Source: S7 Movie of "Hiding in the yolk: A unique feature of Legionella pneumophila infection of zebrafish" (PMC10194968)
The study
The authors set up zebrafish larvae as a model for Legionella infection and examine how bacterial dose, the bacterial type IV secretion system and the innate immune cells affect the infection.

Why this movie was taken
To film neutrophils and bacteria together after injection into the bloodstream. Living, anaesthetised lyz:DsRed larvae were injected 72 h after fertilisation; the caudal area is shown. Red: neutrophils (DsRed). Green: L. pneumophila (GFP). Macrophages are present but not labelled. Grey: bright field. Three larvae side by side: left, low dose of wild-type bacteria (about 10^3); middle, high dose of wild type (about 10^4); right, high dose of the ΔdotA mutant, which lacks a working type IV secretion system. Confocal maximum projections. The caption gives about 20 min to 16 h after injection; the right panel's clock runs from 0 to about 20.9 h. The right panel's labels are turned sideways, and the left and middle panels are black by the last frame. Scale bars 50 µm (left, middle) and 75 µm (right).

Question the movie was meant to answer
How do neutrophils and bacteria behave over time, and does this differ with dose or bacterial strain?

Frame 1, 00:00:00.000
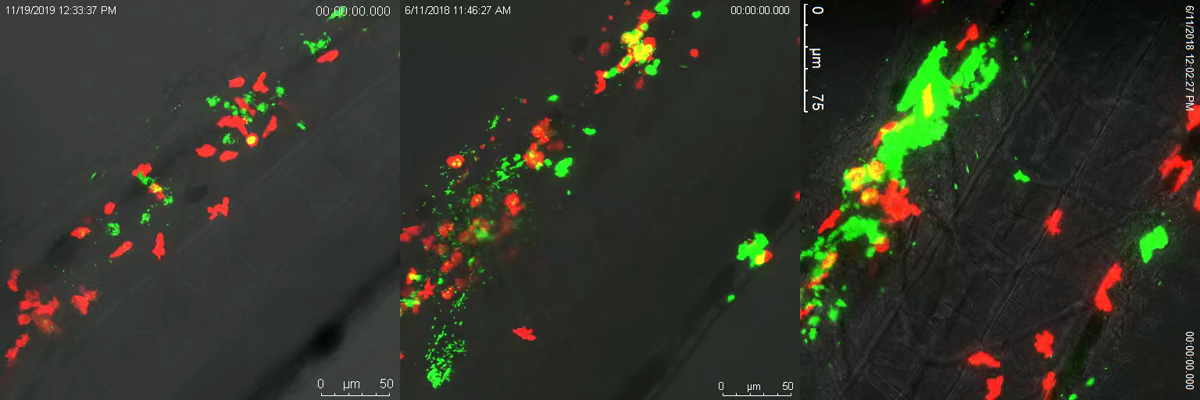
The tail of a 3-day-old larva holds the caudal haematopoietic tissue, where blood passes slowly through a venous plexus lined by resident neutrophils and macrophages, so bacteria injected into the blood tend to be caught here. At this age the larva relies on innate immunity. In other zebrafish work, macrophages are efficient at taking microbes from body fluids, while neutrophils are best at clearing microbes lying on surfaces (PMC6049935). Wild-type *Legionella* uses its Dot/Icm type IV secretion system to deliver effectors that divert its vacuole from lysosomes and allow replication; ΔdotA can be engulfed but cannot do this. The movie therefore tests whether phagocytes clear the bacteria, and whether dose or secretion changes the outcome.

Capture is already well under way about 20 minutes after injection. At low dose, small bacterial clusters sit among many neutrophils, only a few of which overlap GFP. At high dose, wild-type bacteria form many specks and clumps, and more neutrophils carry GFP; some are already round and speckled with bacteria. ΔdotA lies in large, lobed masses, probably bacterial aggregates or packed, unlabelled macrophages, beside rounded neutrophils with strong GFP overlap that suggests uptake, although a projection can superimpose separate cells. A few rod-like specks remain apart. ΔdotA thus reaches phagocytes without a working secretion system; its fate there remains open.

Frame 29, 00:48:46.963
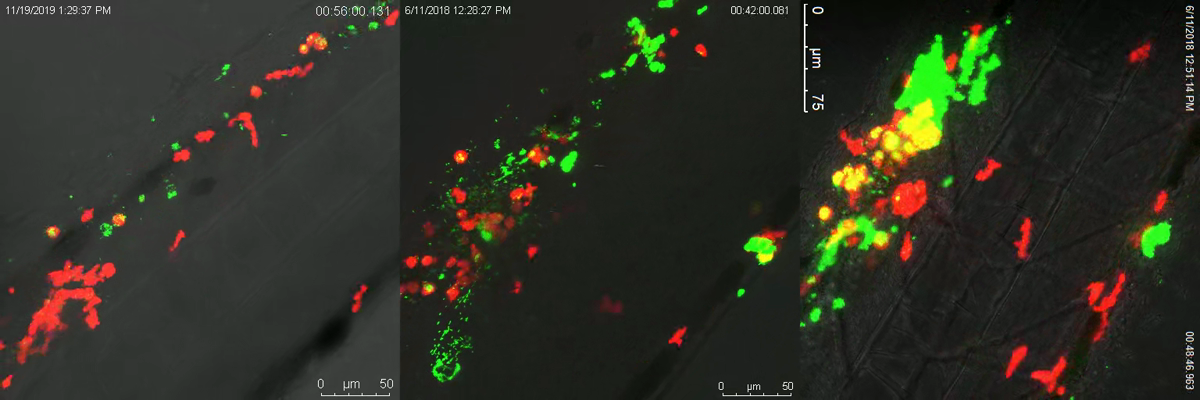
Neutrophils are now taking hold of the ΔdotA masses on a large scale. Over about 49 minutes, DsRed–GFP overlap spreads from the edge deep into the main mass, most clearly after the first 14 minutes. Rounded cells packed with GFP replace part of the bacteria-only area, which fits phagocytosis of clumped bacteria better than chance superposition. Neutrophils away from the mass stay elongated or branched and keep crawling, so loaded cells have probably rounded up and slowed. An isolated GFP clump leaves its place and similar signal appears nearer the main mass, perhaps carried by an unlabelled macrophage.

At low dose, visible GFP roughly halves while a few neutrophils carry it, consistent with early clearance or transport out of view. Neutrophils also pack into a dense cluster with almost no GFP by 56 min, so visible bacteria do not explain their gathering.

High-dose wild type may already be costing neutrophils. A round, bacteria-speckled neutrophil in the plexus loses its DsRed abruptly at about 12 min and leaves its GFP specks in place, as expected if the cell burst. Neutrophils leave or lose signal at the upper clump, whose GFP persists. The bacteria are not visibly expanding, so replication cannot be inferred.

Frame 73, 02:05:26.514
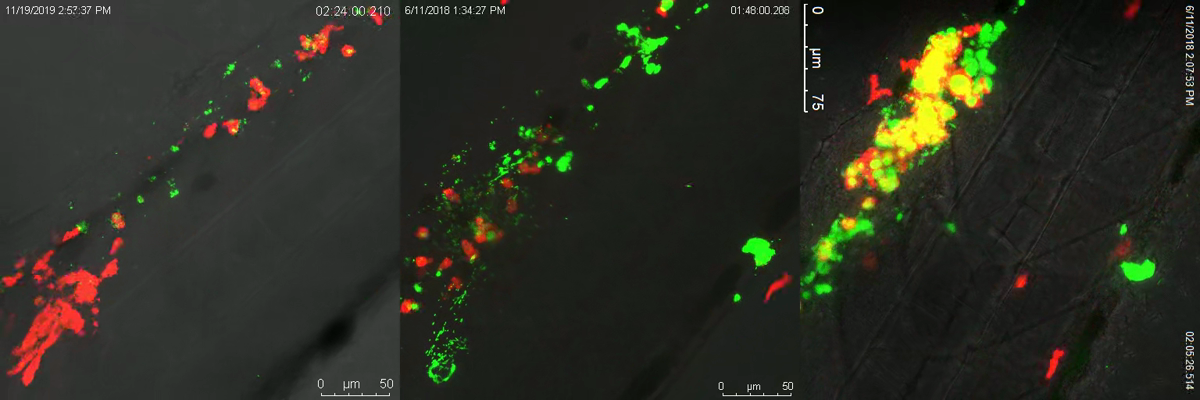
Neutrophils complete their takeover of the main ΔdotA mass. Overlap advances through it from the already occupied end and covers nearly all of it by about 1 h 50 min, then changes little. Many cells there are swollen and round, with a DsRed rim around a GFP-filled interior, which strengthens the case for engulfment over superposition. Crawling neutrophils become scarcer in the surrounding tissue, consistent with recruitment to the mass. Uptake does not need a working secretion system, but persistent GFP means digestion is not yet evident. Neighbouring GFP-only clumps are only partly occupied; some may be macrophages.

High-dose wild type is instead losing its neutrophils. Their DsRed area falls by about half between 42 min and 1 h 48 min, while the area of bacterial GFP hardly changes. A stationary, round neutrophil packed with bacteria loses its DsRed between about 46 and 48 min, and its bacteria remain as a cell-sized group on the same spot. Sudden loss in place with the cargo left behind points to lytic death rather than migration. On the isolated clump, overlap fades between 1 h 36 min and 1 h 42 min with no neutrophil seen leaving; death or departure is possible.

At low dose, the dense neutrophil cluster grows, still almost free of GFP, and bacteria stay sparse without visible expansion.

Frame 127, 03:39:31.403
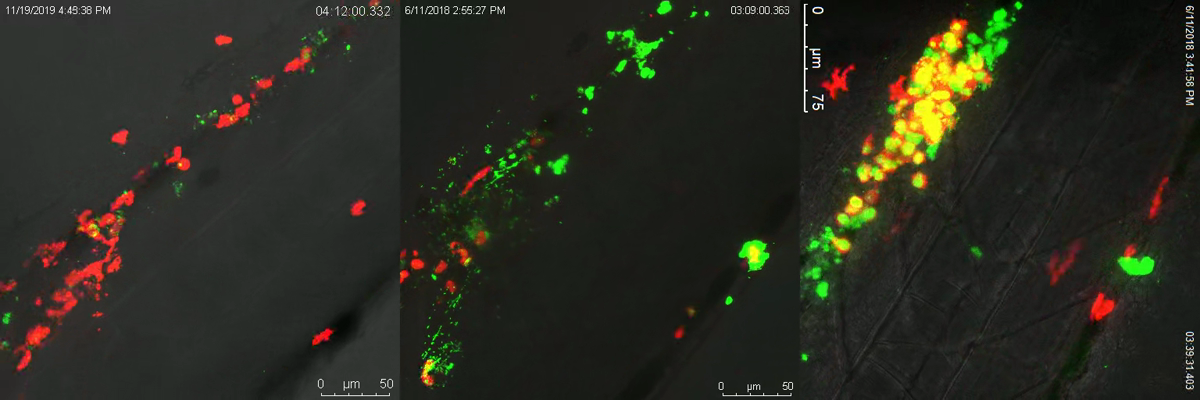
The neutrophils around ΔdotA now behave as separate, bacteria-laden phagocytes. The nearly continuous overlap resolves over about 95 minutes into round cells with DsRed rims and GFP cores. One loaded cell appears beside the mass after about 2 h 54 min and stays nearby, and the short rods around the mass become fewer. This strengthens the case for engulfment; the broken-up overlap could reflect cell rearrangement or early digestion, but GFP remains strong. Access or recognition still seems uneven: neutrophils crawl past the clump near the tail's dorsal edge without visibly loading.

High-dose wild type still draws new neutrophils, and some are lost once loaded. A round neutrophil with a GFP core loses its DsRed at about 2 h 45 to 2 h 48 min, leaving the core in place. A crawling cell touches the isolated clump briefly near 1 h 52 min and leaves; another arrives at 2 h 57 min and overlaps its interior by 3 h 06 min. At the ring-shaped deposit, a neutrophil arrives by 3 h 06 min and the ring's outline starts to vanish under it, as if the bacteria are being swept up. Most other bacteria stay unaccompanied.

At low dose, the dense neutrophil cluster loosens and sheds small DsRed fragments from about 2 h 44 min, so some cells there have probably broken up, while others roam into nearby tissue. Bacteria remain sparse.

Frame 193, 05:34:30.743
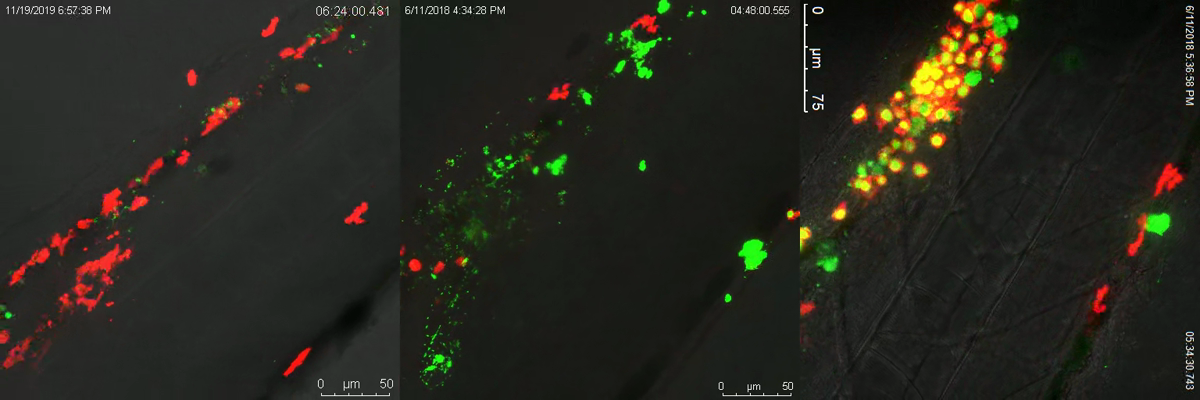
The neutrophils that engulfed ΔdotA are alive and regaining mobility. The packed mass loosens, and from about 4 h 56 min loaded cells emerge along its flank; by 5 h 34 min some stand clear of it, with pointed DsRed protrusions. Their GFP cores look smaller within broader DsRed rims, consistent with compaction or early digestion, though GFP stays bright. Rounded GFP-only bodies among them are probably loaded macrophages. The clump near the tail's edge becomes more compact, yet neutrophils touching it still do not visibly load; it may lie inside a macrophage.

High-dose wild type can be engulfed, but the phagocytes do not last. The neutrophil at the ring-shaped deposit gathers most of the ring by 3 h 15 min and rounds up around a GFP core. Between about 4 h 03 and 4 h 12 min its DsRed fades, and the core stays behind as a compact clump. DsRed within the isolated clump also vanishes by 4 h 06 min, and a stationary neutrophil in the plexus disappears between 4 h 21 and 4 h 24 min. Loss of the cell with its cargo left in place favours death over departure. Two neutrophils reach the upper clumps by 4 h 48 min, so recruitment has not stopped.

At low dose, neutrophils remain numerous and motile, and bacteria become sparser still, favouring containment.

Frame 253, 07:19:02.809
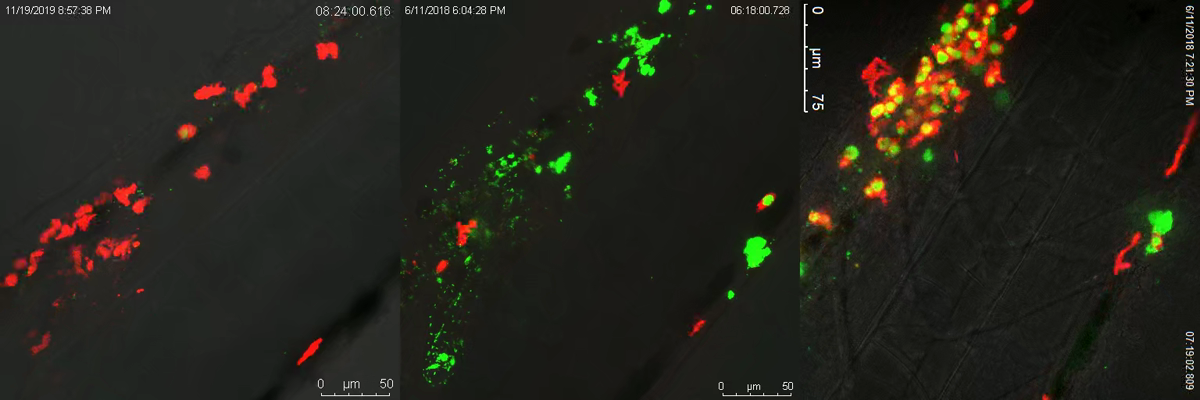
Neutrophils holding ΔdotA now appear to be processing their cargo. Over about 105 minutes their GFP cores gradually shrink and dim, while the DsRed cell bodies become broader, more irregular and able to extend protrusions. Digestion or acid quenching of GFP in maturing phagosomes would explain this. Generalised bleaching is less likely, since the clump near the tail's edge stays bright. A GFP-carrying neutrophil appears away from the mass at about 6 h 26 min, so some bacteria may be transported. From about 6 h 09 min, neutrophils repeatedly contact the tail-edge clump and briefly overlap it, perhaps sampling its surface, but most of it remains unoccupied.

With high-dose wild type, a neutrophil carrying a GFP core crawls in near the isolated clump from about 4 h 48 min and stays beside it from about 5 h 12 min, so some neutrophils still load and survive. Another overlaps the clump itself from about 5 h and is gone by 5 h 24 min. GFP material sweeps along a vessel in one frame at 6 h, so some bacteria or laden cells probably still circulate. Most bacterial foci persist, with few neutrophils and no clear expansion.

At low dose, GFP is almost gone while neutrophils remain numerous and mobile, strengthening the case for clearance.

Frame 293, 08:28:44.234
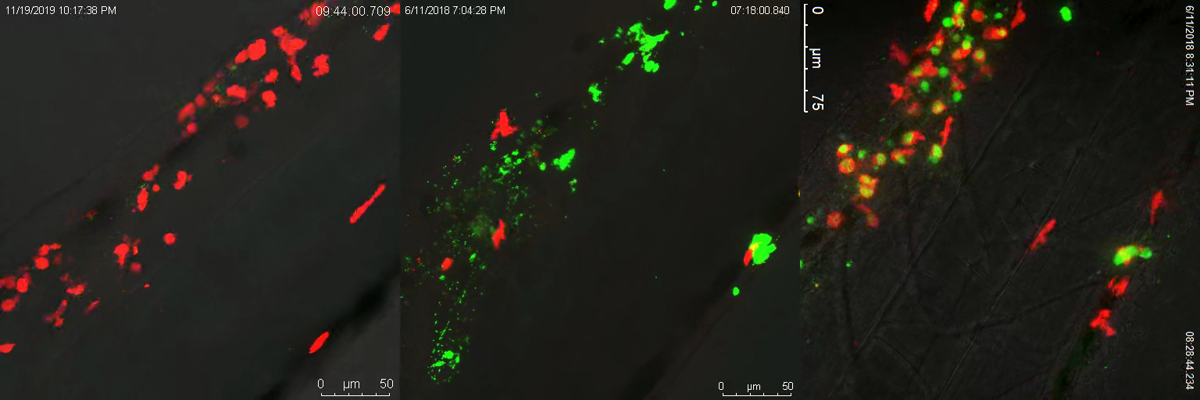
Neutrophils carrying ΔdotA are dispersing from the main mass, and neutrophils are now also working on the tail-edge clump as it breaks up. In the mass, gaps open between loaded cells, which remain motile, while many GFP cores become smaller and some dimmer, in line with continued processing. A lobed GFP-only body moves out along the flank by about 7 h 54 min and is gone from there by 8 h 29 min; it is probably a laden macrophage. The tail-edge clump gains strong overlap by 7 h 54 min, then fragments. One rounded piece stands apart with DsRed overlap at 8 h 04 to 8 h 08 min but is GFP-only by 8 h 11 min, so that contact did not last. The main remnant keeps its overlap to 8 h 29 min, so neutrophils are late to engage this clump rather than unable to.

With high-dose wild type, another neutrophil overlaps the isolated clump by 7 h, before the loaded neighbour moves off by 7 h 06 min, so visits continue. The clump and most other foci persist without clear expansion.

At low dose, neutrophils remain abundant and mobile around only faint GFP specks, so containment holds but is not proven sterile.

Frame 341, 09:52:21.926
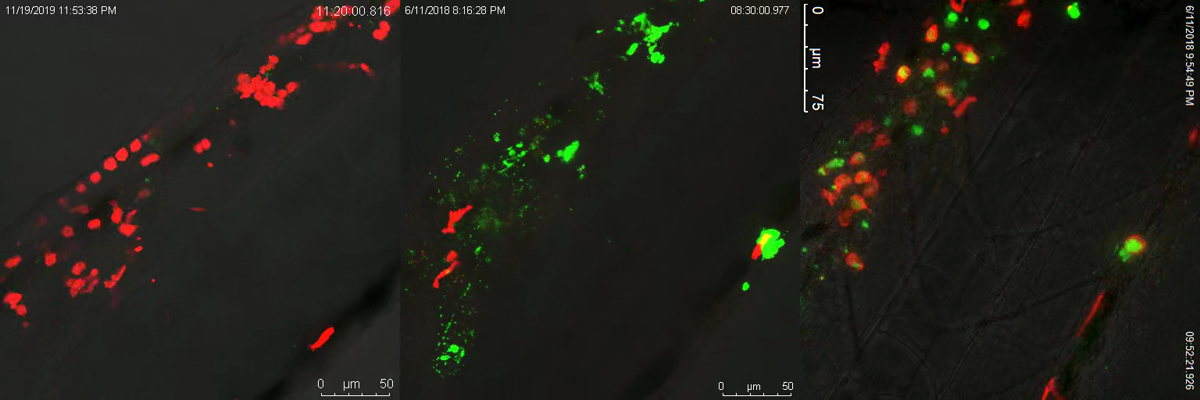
Neutrophils carrying ΔdotA continue to thin out and process their cargo. The main mass opens into separate cells, and many at its headward end now show diffuse, weak GFP within DsRed, consistent with further digestion. Several GFP-only bodies stay bright, so clearance is uneven; these may be macrophages. At the tail edge, the remnant becomes compact, with sustained neutrophil overlap and finally a partial DsRed rim, favouring engulfment over another brief visit.

With high-dose wild type, a neutrophil that already carries a GFP core arrives beside a small clump below the upper deposits at about 7 h 33 min. At 7 h 48 min DsRed spreads over the small clump, which turns granular, and a compact core forms on it. Neutrophil and bright core disappear together by 8 h 15 min, leaving a fainter, broken remnant, so a loaded cell probably left with part of the bacteria. The isolated clump loses its neutrophil and regains one by 8 h 06 min. Most foci persist without clear expansion.

At low dose, neutrophils gather from about 10 h 32 min into a tight cluster by 11 h 20 min, with only faint GFP specks nearby. Residual bacteria, debris or neutrophil-to-neutrophil signalling could draw them together; the trigger is not visible.

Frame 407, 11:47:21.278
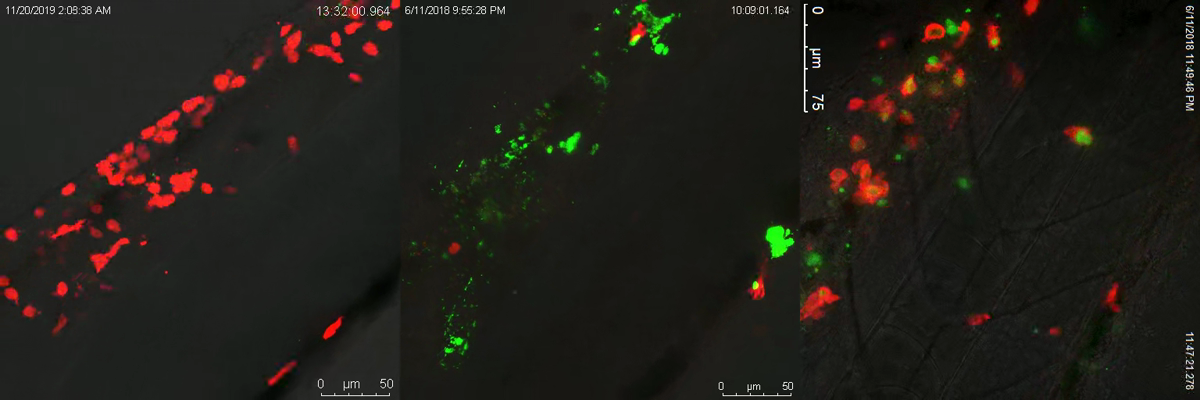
Neutrophils now appear to move ΔdotA through the tissue. The loaded tail-edge cell leaves between about 10 h 13 min and 10 h 48 min and then settles in the tissue between the tail edge and the main mass. Its GFP core and DsRed body travel together, which favours engulfment, although a neutrophil clinging to a laden macrophage could look the same. A GFP-only body beside its starting point appears by 10 h 13 min and is gone by 10 h 48 min, perhaps a macrophage. In the mass, many neutrophils keep only weak GFP and bright GFP-only bodies become fewer, consistent with continuing digestion.

With high-dose wild type, overlap on the isolated clump dwindles and is gone by 9 h 36 min, leaving the clump intact. At 10 h 09 min a neutrophil overlies its small satellite, whose GFP has not moved, so this may be contact only. Scattered bacteria in the plexus begin to dim; loss of bacteria, bleaching or a change of focus could cause this. Bacteria show no clear expansion.

At low dose, the tight neutrophil cluster disperses by 11 h 28 min. Cells form files by 11 h 44 min, probably along a vessel, then regroup elsewhere in the tissue by 13 h 32 min beside faint GFP specks: surveillance continues and containment holds.

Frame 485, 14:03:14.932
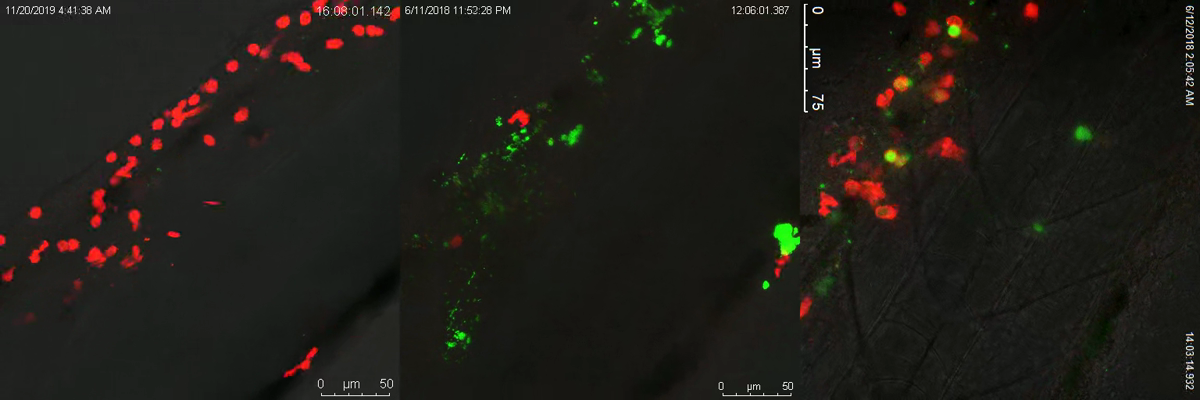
Neutrophils are parting from bacteria they seemed to have secured. In the ΔdotA larva, the displaced tail-edge cell stretches away from its GFP core by 12 h 54 min, and by 13 h 18 min only a compact, slowly dimming GFP body remains. The neutrophil may have released its cargo, left a laden macrophage it was accompanying, or lost DsRed as it died. A GFP-only body nearby creeps toward the dorsal edge, then stops, probably a macrophage. In the thinning mass, most neutrophils hold little GFP, and a few compact bright bodies gain DsRed overlap by 14 h, so clearance continues unevenly.

With high-dose wild type, the satellite stays exactly in place through neutrophil contacts at 10 h 18 and 10 h 51 min, so these cells touch it without ingesting it. The few neutrophils roam between foci and none visibly loads. GFP in the plexus and the upper deposits keeps fading, while the isolated clump stays too bright to show any loss. Killing, bleaching and focus cannot be separated, and there is no clear expansion.

At low dose, neutrophils keep patrolling, repeatedly touching a faint GFP speck that still persists.

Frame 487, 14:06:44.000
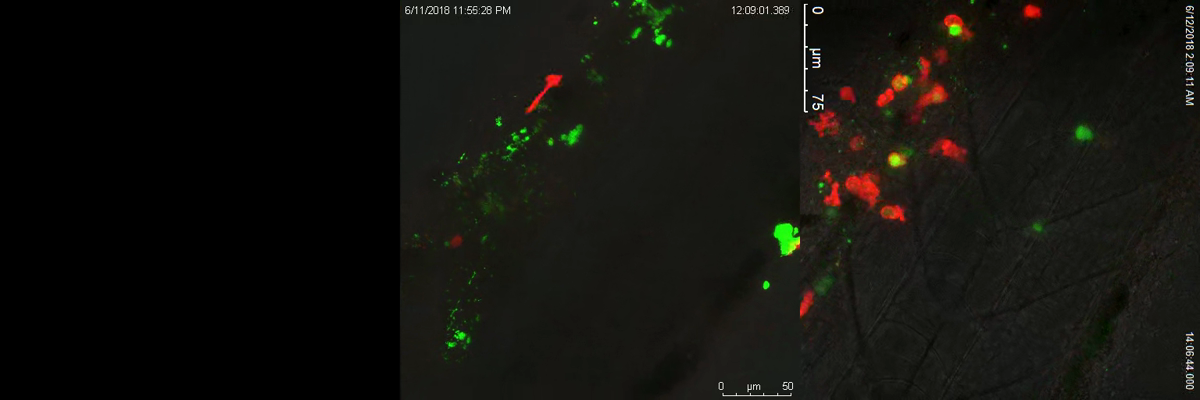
High-dose wild-type bacteria still attract neutrophils that can crawl but do not stay. Over about 3 minutes, the neutrophil beside the central bacterial deposits changes from a compact cell to a long one with a broad front and thin trailing tail, its front advancing roughly 35 µm. This speed and polarity show a healthy, actively migrating cell. It carries no obvious GFP, and the deposits it leaves are intact, so this was probably contact without substantial uptake. At the isolated clump, the neutrophil shifts from below it to its side, while the clump and its satellite stay put.

In the ΔdotA larva, neutrophils in the thinning mass extend and reshape around compact GFP bodies that barely move, and the two GFP-only bodies beyond the mass remain in place. Digestion cannot be judged over so short an interval.

The low-dose recording has ended. Its last view, at about 16 h, showed abundant neutrophils and only a faint GFP speck, which supports containment but not sterility.

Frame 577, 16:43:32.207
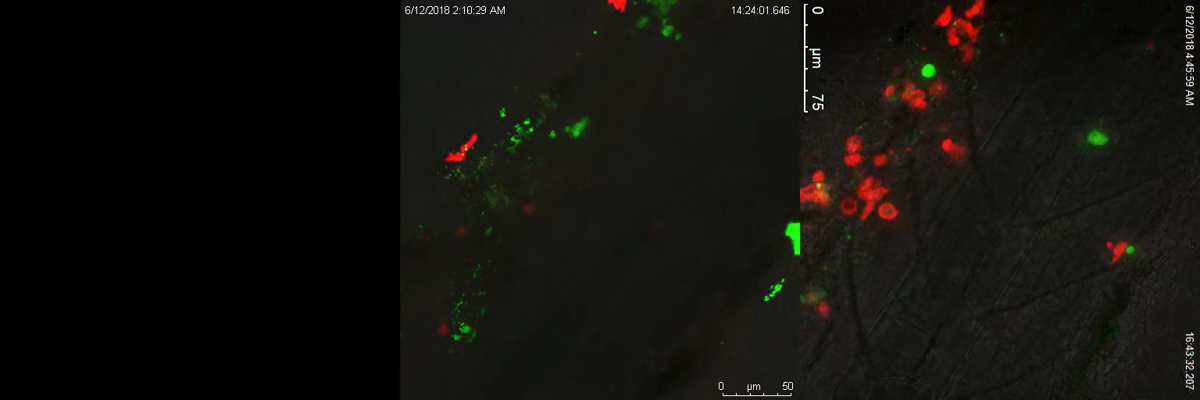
Neutrophils that engulfed ΔdotA are losing the last of their visible cargo. Two bright GFP-loaded cells in the main mass are still present at about 15 h but gone by 15 h 27 min, through departure or loss of signal. Several remaining cells are DsRed rings with dim centres, perhaps large phagosomes whose bacteria have been digested or GFP quenched. One bright body loses its DsRed partner by about 15 h 50 min and drifts into the mass as a smooth, cell-sized sphere, probably a rounded macrophage or a dying cell. Beyond the mass, a neutrophil contacts the smaller GFP-only body by 15 h 27 min; both move farther away, then stay together without clear engulfment.

With high-dose wild type, the compact satellite comes apart just after a neutrophil visit. The neutrophil overlies it at 12 h 51 min and is off it by 12 h 54 min; the satellite swells at 12 h 57 min and is scattered specks by 13 h. The neutrophil may have broken up the cluster, or a host cell holding it may have ruptured. The specks brighten into an elongated trail by 13 h 36 min, and another neutrophil touches it at 13 h 39 to 13 h 42 min without removing it. Neutrophils keep visiting the central deposits, which fade further but stay visible without clear expansion.

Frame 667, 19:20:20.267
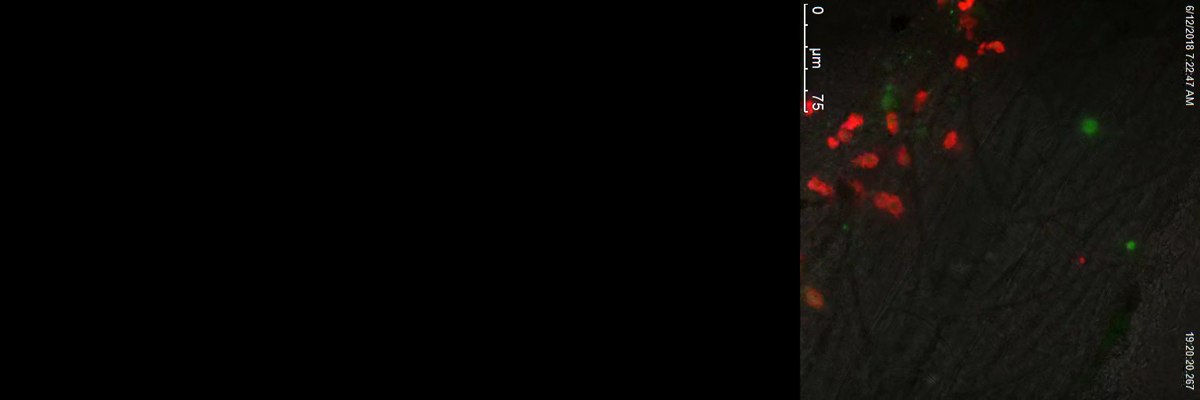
Neutrophils in the ΔdotA larva have nearly finished disposing of visible bacteria. The large hollow DsRed rings are gone by 18 h, leaving mostly compact cells with little or diffuse GFP, consistent with late digestion or quenching. The bright sphere touches a neutrophil at about 17 h 11 to 17 h 15 min, then moves deeper into the mass while shrinking and dimming, and is almost gone by 17 h 33 min. A larger, faint GFP haze appears by then roughly 35 µm from it and persists, so the haze is probably another cell rather than the sphere's spilled contents. The sphere may have been digested, quenched, or have moved out of focus.

Beyond the mass, the neutrophil leaves or loses signal between 17 h 36 min and 18 h, again without removing the small GFP body. A tiny, immobile DsRed remnant, already present beforehand, stays nearby, probably a neutrophil fragment. The larger GFP-only body rounds up and dims slightly.

High-dose wild type kept attracting brief visits: a neutrophil overlapped the upper deposits at 15 h 09 min but was gone by 15 h 30 min. When that recording ended near 16 h, plexus and upper deposits had faded strongly, whereas the isolated clump and the dispersed trail were still bright. No focus clearly expanded.

